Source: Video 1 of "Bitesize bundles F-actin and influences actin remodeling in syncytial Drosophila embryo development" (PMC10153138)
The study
The authors deplete the Synaptotagmin-like protein Bitesize (Btsz) from early Drosophila embryos with maternally driven RNAi and examine actin and nuclear divisions at the syncytial stage, when many nuclei share one cytoplasm.

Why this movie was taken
To compare cortical actin in living embryos, left panel "Control RNAi", right panel "Btsz RNAi". The grey signal is mCherry::MoesinABD, a live F-actin marker; brighter means more marker. The view is top-down onto the embryo surface. At this stage, F-actin forms caps above the nuclei, and pseudo-cleavage furrows form where neighbouring caps meet. The related figure uses nuclear cycle 12; the exact cycles in this movie are not printed. The clock runs from 00:00 to 08:24, read as min:s, over 37 frames (about 14 s apart if evenly spaced). Each panel has a scale bar; its length is not stated for the movie. It is unsure whether frames are projections or single slices. Video 2 of the paper also concerns actin in Btsz RNAi embryos, so the match rests on file order and labels.

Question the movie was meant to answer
How do the arrangement, size and shape of the F-actin compartments change over time in each embryo, and do the two panels differ?

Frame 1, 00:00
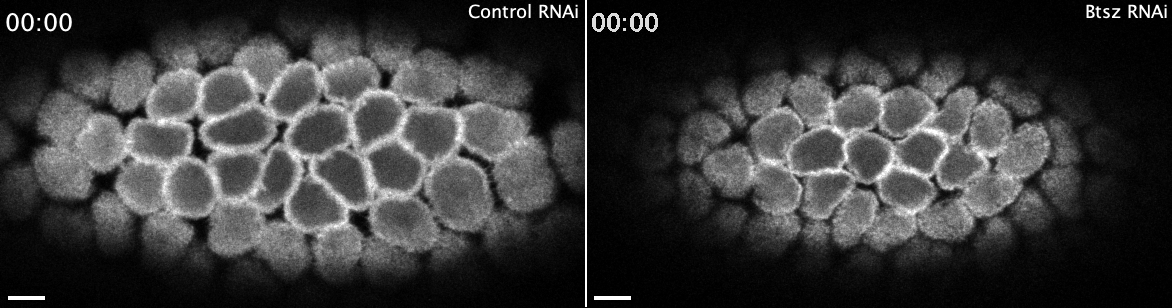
The early fly embryo is a syncytium: nuclei share one cytoplasm, and each organises its own territory of cortex. In earlier work, centrosomes beneath the plasma membrane direct Arp2/3-dependent growth of an F-actin cap above each nucleus. Caps expand through interphase, meet, and as mitosis begins their margins become pseudo-cleavage furrows, built with the formin Diaphanous, myosin and added membrane. These temporary barriers keep neighbouring spindles apart, then retract before the next cycle. Btsz is a synaptotagmin-like protein known to bind Moesin and help organise actin in epithelia, so depleting it asks whether caps and furrows need it for normal form and timing.

Both embryos have already built distinct compartments. Centrally, MoesinABD is concentrated in rims around dimmer interiors, and many neighbours abut; toward the flanks, caps are filled and rounded. Embryo curvature probably explains much of this, with the optical plane passing below the caps centrally but through them at the flanks. Dark gaps remain at many junctions, so packing is incomplete, consistent with late cap expansion or early furrow formation. The Btsz RNAi compartments look somewhat smaller, but cap formation clearly still occurs. A different cycle, phase or imaging depth could explain that size difference, so one frame cannot assign it to Btsz loss.

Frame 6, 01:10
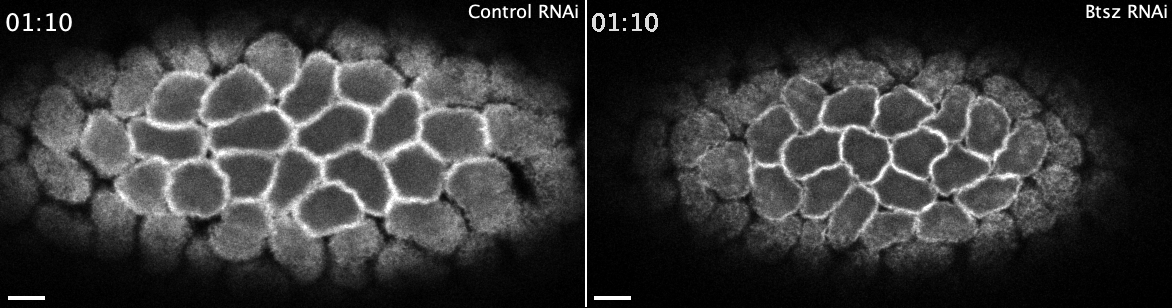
In both embryos, expanding caps are running into their neighbours, and their separate margins are becoming shared borders. In the control, central caps enlarge, most dark gaps between them close, and rounded outlines become polygons joined at vertices. One gap toward a flank persists and even widens, so packing is still uneven. In other work, Arp2/3-driven growth pushes caps outward until they collide, then actin and membrane are directed into furrows at the contacts. MoesinABD now marks a more continuous network around dim interiors, which fits that transition, although furrow depth cannot be read from this view.

The Btsz RNAi embryo also closes its gaps, and rims become visible around many more compartments, so Btsz depletion has not blocked cap expansion or border formation. Its borders, however, have become thinner and wavier than the control's broad, straighter ones. Less border actin or weaker, uneven tension could probably explain this, but so could a different phase or focal depth.

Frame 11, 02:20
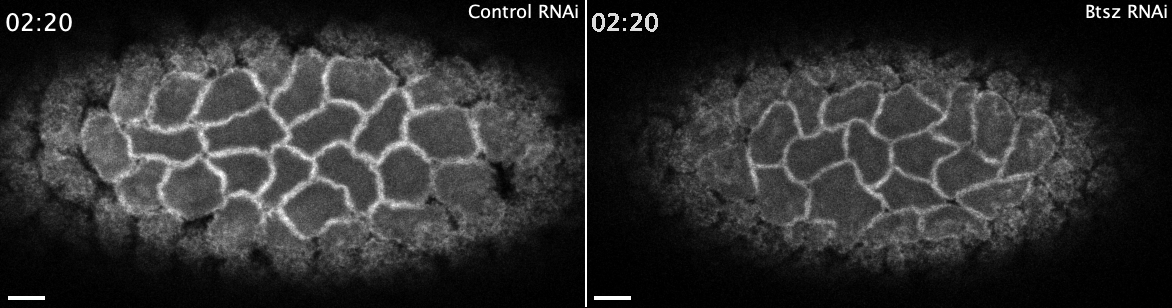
Both embryos are now taking down cortical actin that they had just gathered, and in the Btsz RNAi embryo one furrow disappears altogether. MoesinABD fades along most borders, and the smooth flank caps break into rough, granular patches whose outlines blur together. In earlier work, actin-rich protrusions on the caps decline by metaphase while furrows extend (PMC12839969), and furrows retract later in mitosis, so both embryos are probably in mitosis. Bleaching or a focal shift could add to the dimming, but would not readily explain the caps' fragmentation.

The control keeps a continuous central network, and its compartments hold their places while a few junction gaps narrow. In the Btsz RNAi embryo, one complete border just off-centre thins from about 01:24, breaks in the middle and is gone by 02:20. Two neighbours become one large compartment, while adjacent borders keep clear contrast, so general fading or a change of plane explains this poorly. Several outer borders also stop closing around their compartments. Another Btsz RNAi embryo filmed in this study likewise loses borders while its control keeps them, so this furrow probably was unstable without Btsz. The embryo's faster overall fading may instead mean that it is further through its cycle, and no chromosome marker is present to decide. Its remaining borders stay thin.

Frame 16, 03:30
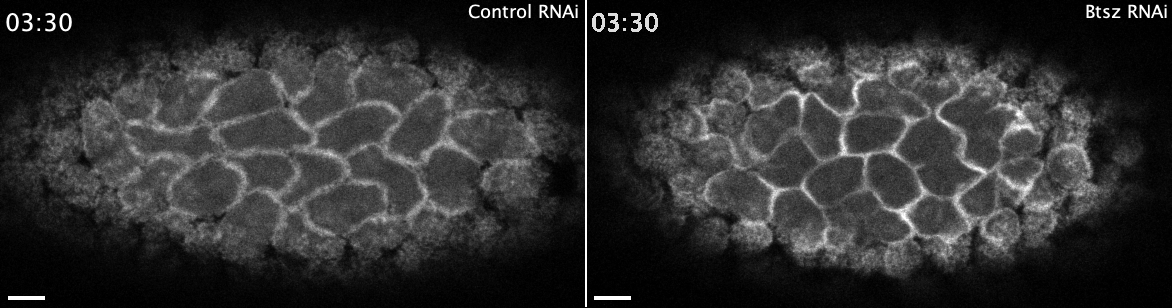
The Btsz RNAi embryo has turned from losing cortical actin to rebuilding it, probably as its nuclei leave mitosis. MoesinABD brightens along its borders, and smooth, rounded caps re-emerge from the granular patches at the flanks. Near one pole, a compartment develops a faint border across its middle and then becomes two smaller halves. In earlier work, caps elongate and split as daughter nuclei separate, each pair of centrosomes then organising a new cap. That is probably happening here, with the pole ahead of the centre, as in many mitotic waves. The two compartments that had fused remain one open space through 03:16, and only then does a faint arc begin to form inside it. Not every other border recovers: beside the splitting compartment, one shrinks to a curved fragment with a free end, through furrow regression or loss from the focal plane.

The control dims until about 03:16 and is only now levelling off. Its central compartments stretch, perhaps as spindles elongate, and a rounded cap is only now appearing near one pole. All its central borders persist, though faint. The Btsz embryo's early recovery makes a phase lead a better explanation for its general fading than unstable furrow actin, but not for the border that vanished while its neighbours held.

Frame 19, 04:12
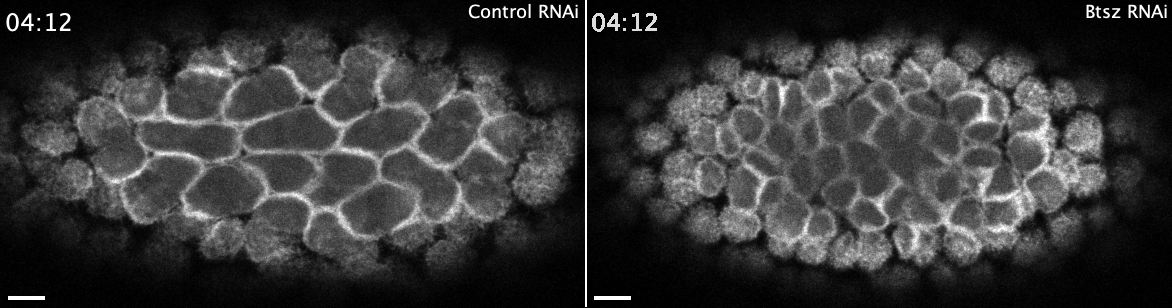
The Btsz RNAi embryo is replacing its old compartments with about twice as many smaller ones, probably as daughter nuclei separate and their centrosomes organise new caps. Division spreads inward from both poles and reaches the centre last. Faint borders appear within large compartments while many old central borders fade, consistent with parental furrows regressing. At the flanks, granular patches resolve into separate, rounded caps. The space opened by the lost border also fills with separate, rounded compartments, so the nuclei there can still organise cortex. Some old borders survive: the curved fragment beside the first split pair brightens and now walls new compartments, so regression looks less likely there. Btsz depletion therefore still permits cap splitting and rebuilding, although the new compartments are uneven in size and shape.

The control has now also turned from dimming to recovery. MoesinABD sharpens along borders around elongated, still undivided central compartments, while a cap near one pole pinches into two lobes. This resembles the Btsz embryo's state at 03:30, supporting a lead of roughly 40–55 s. Division timing accounts for about a two-fold part of the present size difference. The rest was already there, because Btsz compartments were about a quarter smaller than the control's at 01:10, before either embryo split.

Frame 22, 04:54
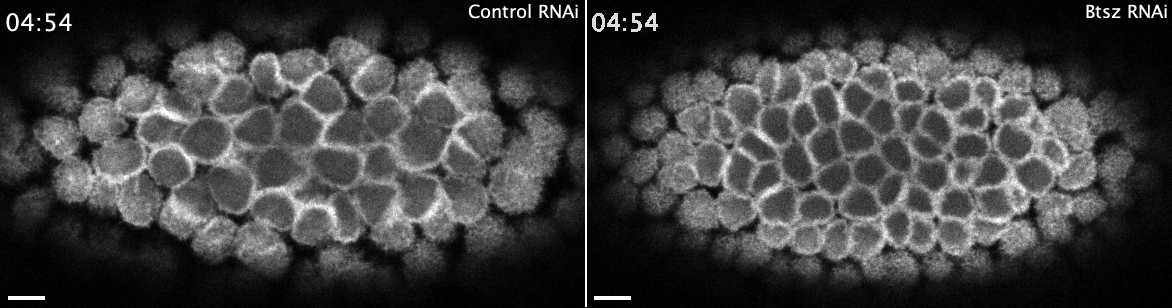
The control is now splitting its caps, probably as daughter nuclei move apart and each takes over its own patch of cortex. Long compartments pinch at the waist, thin MoesinABD seams cross their middles, and the halves round up into daughters. Near one pole, a seam spans its compartment early yet stays much fainter than the surrounding parental borders. Some old central borders fade, while others persist beside the new daughters.

The Btsz RNAi embryo has moved from splitting to consolidation. Its centre, the last part to resolve, gains closed borders that brighten and even out around darker interiors, so much of the earlier unevenness was transitional. Btsz depletion has not prevented a continuous actin network from being rebuilt.

The control now resembles the Btsz embryo at 04:12, again fitting a lead of roughly 40–55 s. Its daughters are larger than the Btsz daughters were at that matching stage, just as its parent compartments were larger before division. The difference has thus passed through division almost unchanged, so nuclear density, a different cycle or Btsz loss is a better explanation than timing.

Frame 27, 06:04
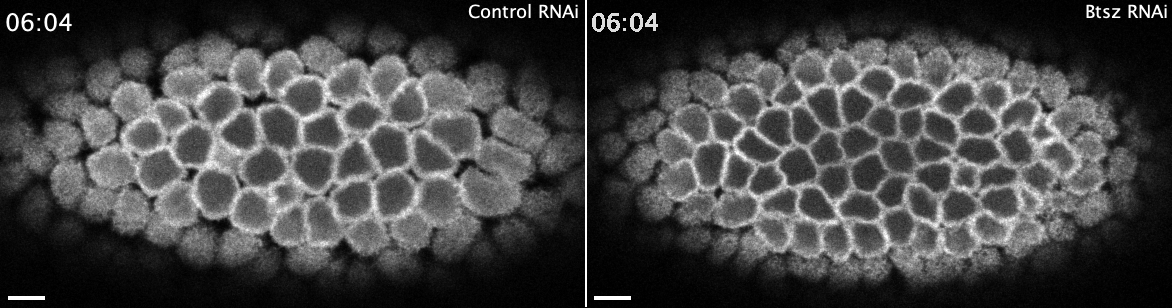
Both embryos have moved from dividing their cortex to expanding the new caps, probably as their nuclei enter the next interphase. In the control, the faint seams between daughters gain MoesinABD until they match the older borders. Rounded daughters then press into polygons with evenly bright rims and darker interiors. Not all parental actin is cleared: where old central borders faded, one diffuse patch stays wedged among several daughters and never opens a dark interior, and a very small compartment forms nearby. Gaps remain at many junctions, so expansion is unfinished, probably still driven by Arp2/3-dependent growth.

The Btsz RNAi compartments are already tightly packed, angular and, at the centre, fairly uniform in size. Their borders are again narrower than the control's, about three-quarters as wide, but are no more irregular. Unlike at 01:10, they are dimmest at the centre. Even allowing for the phase lead, the control keeps broader rims, larger compartments and more gaps. The size ratio matches that before division, at about three-quarters of the control's area. The repeat across two cycles makes a passing phase effect less likely. Weaker border actin without Btsz could explain the narrow borders, but smaller, denser territories or a different focal depth could too.

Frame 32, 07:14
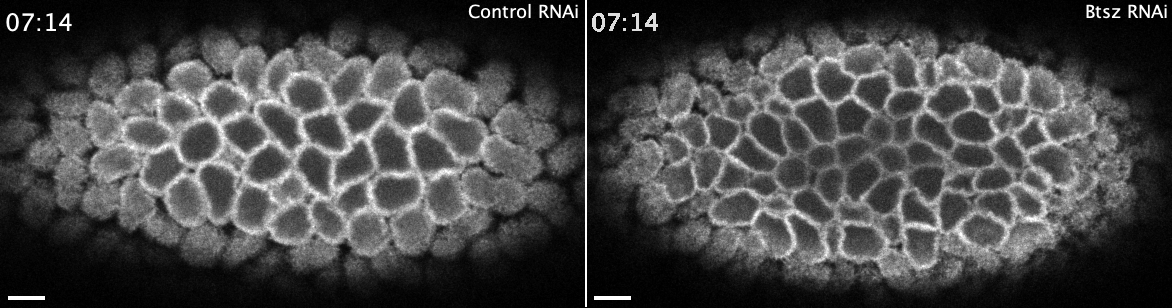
The control is completing cap packing, while the Btsz RNAi embryo is probably already moving toward mitosis with a less uniform network. Control caps press into the remaining gaps and most close; one rounded compartment stretches into a wedge as its neighbours crowd it. MoesinABD keeps the shared borders broad and fairly even, and flank caps stay smooth. Territories are uneven here too: the very small compartment remains squeezed and fills with actin, and two neighbours close to it begin to shrink, one losing about two-fifths of its clear interior.

In the Btsz RNAi embryo, compartments become more unequal, with small ones wedged among large ones. Central borders stay thin and dim further, while some borders near the flanks brighten into sharp, curved segments. Flank caps turn granular and ragged, as when caps began dispersing around 02:20. A phase lead could explain that roughening, but less easily the uneven borders, since the control has not passed through a similar thin-bordered state. Btsz loss may therefore disturb how actin is distributed among furrows, although tilt, focal depth or nuclear spacing could contribute.

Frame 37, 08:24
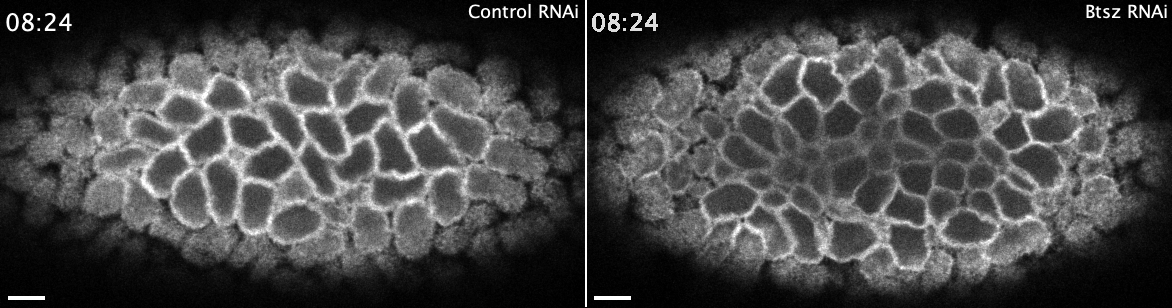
Both embryos are probably nearing mitosis, but only the control carries an evenly reinforced network toward it. Most control caps finish turning into angular, closely joined compartments, and MoesinABD stays bright along sharp borders around darker interiors, as expected if furrows are deepening. Its flank caps mostly stay smooth, with only a few patches breaking up, which fits a control that still trails the Btsz RNAi embryo. The two shrinking neighbours now collapse, losing roughly half and more than two-thirds of their clear interiors, and granular actin spreads over the first. The very small cap beside them keeps its outline. The control thus also loses territories, perhaps because nuclei leave the cortex or because neighbours squeeze them.

In the Btsz RNAi embryo, central borders fade progressively while those nearer the flanks stay bright, and compartment sizes diverge much further than in the control. Among the outer compartments, one small one fills with granular actin and loses its outline, while another steadily shrinks between larger neighbours. Uneven furrow tension or nuclei leaving the cortex could cause this, but neither is labelled.

Across the movie, Btsz depletion permits cap division and rebuilding but accompanies the loss of one whole border and thinner, less uniform borders. Focal depth and nuclear density could contribute, especially with one embryo each.

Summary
In the syncytial embryo, each nucleus organises its own patch of cortex. In earlier work, centrosomes direct cap growth, and meeting caps form pseudo-cleavage furrows that separate spindles and then retract. Here MoesinABD reports the F-actin through one round of this cycle; nuclei are unlabelled, so phases are inferred.

At 00:00 both embryos have distinct compartments with gaps between them. By 01:10 caps collide and share borders. By 02:20 borders dim and flank caps become granular, probably during mitosis, and in the Btsz RNAi embryo one complete border vanishes, fusing two compartments. That embryo recovers from about 02:34 and has roughly doubled its compartments by 04:12, while control compartments are elongated but undivided. Control caps split by 04:54.

At 06:04 both embryos expand new caps, probably in the next interphase. By 08:24 the control has mostly angular compartments with strong, fairly even borders, although two neighbours have shrunk sharply. The Btsz RNAi embryo has unequal compartments, with borders faint at the centre and bright toward the flanks, perhaps as mitosis approaches.

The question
The movie answers this partly. Both embryos pass from rounded caps to joined polygons, then to more numerous, smaller compartments, so Btsz depletion does not block cap expansion, splitting or rebuilding. The panels do differ. Before mitosis, only the Btsz RNAi embryo loses a central border completely. Its compartments have about three-quarters of the control's area both at 01:10 and at 06:04. Its borders are narrower at both times, about two-thirds and three-quarters of the control's width, but not consistently wavier. Its size and border brightness become most uneven by 08:24. The 04:12 contrast is largely timing, since the Btsz RNAi embryo leads by roughly 40–55 s. With one embryo each, uncertain cycle and uncertain focal depth, the movie cannot firmly assign the remaining differences to Btsz loss or measure furrow depth. A second Btsz RNAi embryo filmed in the study also loses borders, which strengthens the link for that defect.

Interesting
1. Some parental borders outlast division: one curved fragment in the Btsz RNAi embryo brightens and walls new compartments by 04:12, and some control borders also persist. Furrow remnants may seed new borders. Moderately sure; photoconverting border membrane or actin before division would test for reuse.

2. A few compartments shrink or lose their outlines, including two neighbours in the control by 08:24. Their nuclei could be leaving the cortex, as nuclei do singly or in adjacent pairs in other embryos (PMC13197460), or neighbours could be squeezing them. A nuclear movie from this study shows small nuclei vanishing from the surface of a Btsz RNAi embryo but not its control. Low confidence; histone imaging in depth, with laser cuts to compare border tension, would separate these.

3. Central Btsz RNAi borders fade by 08:24 while outer ones stay bright, as more of that embryo's surface comes into view. Furrows may be shallow, so that a plane now lying deeper passes beneath them centrally, or actin may be unevenly supplied. Low confidence; z-stacks with a membrane marker would distinguish them.

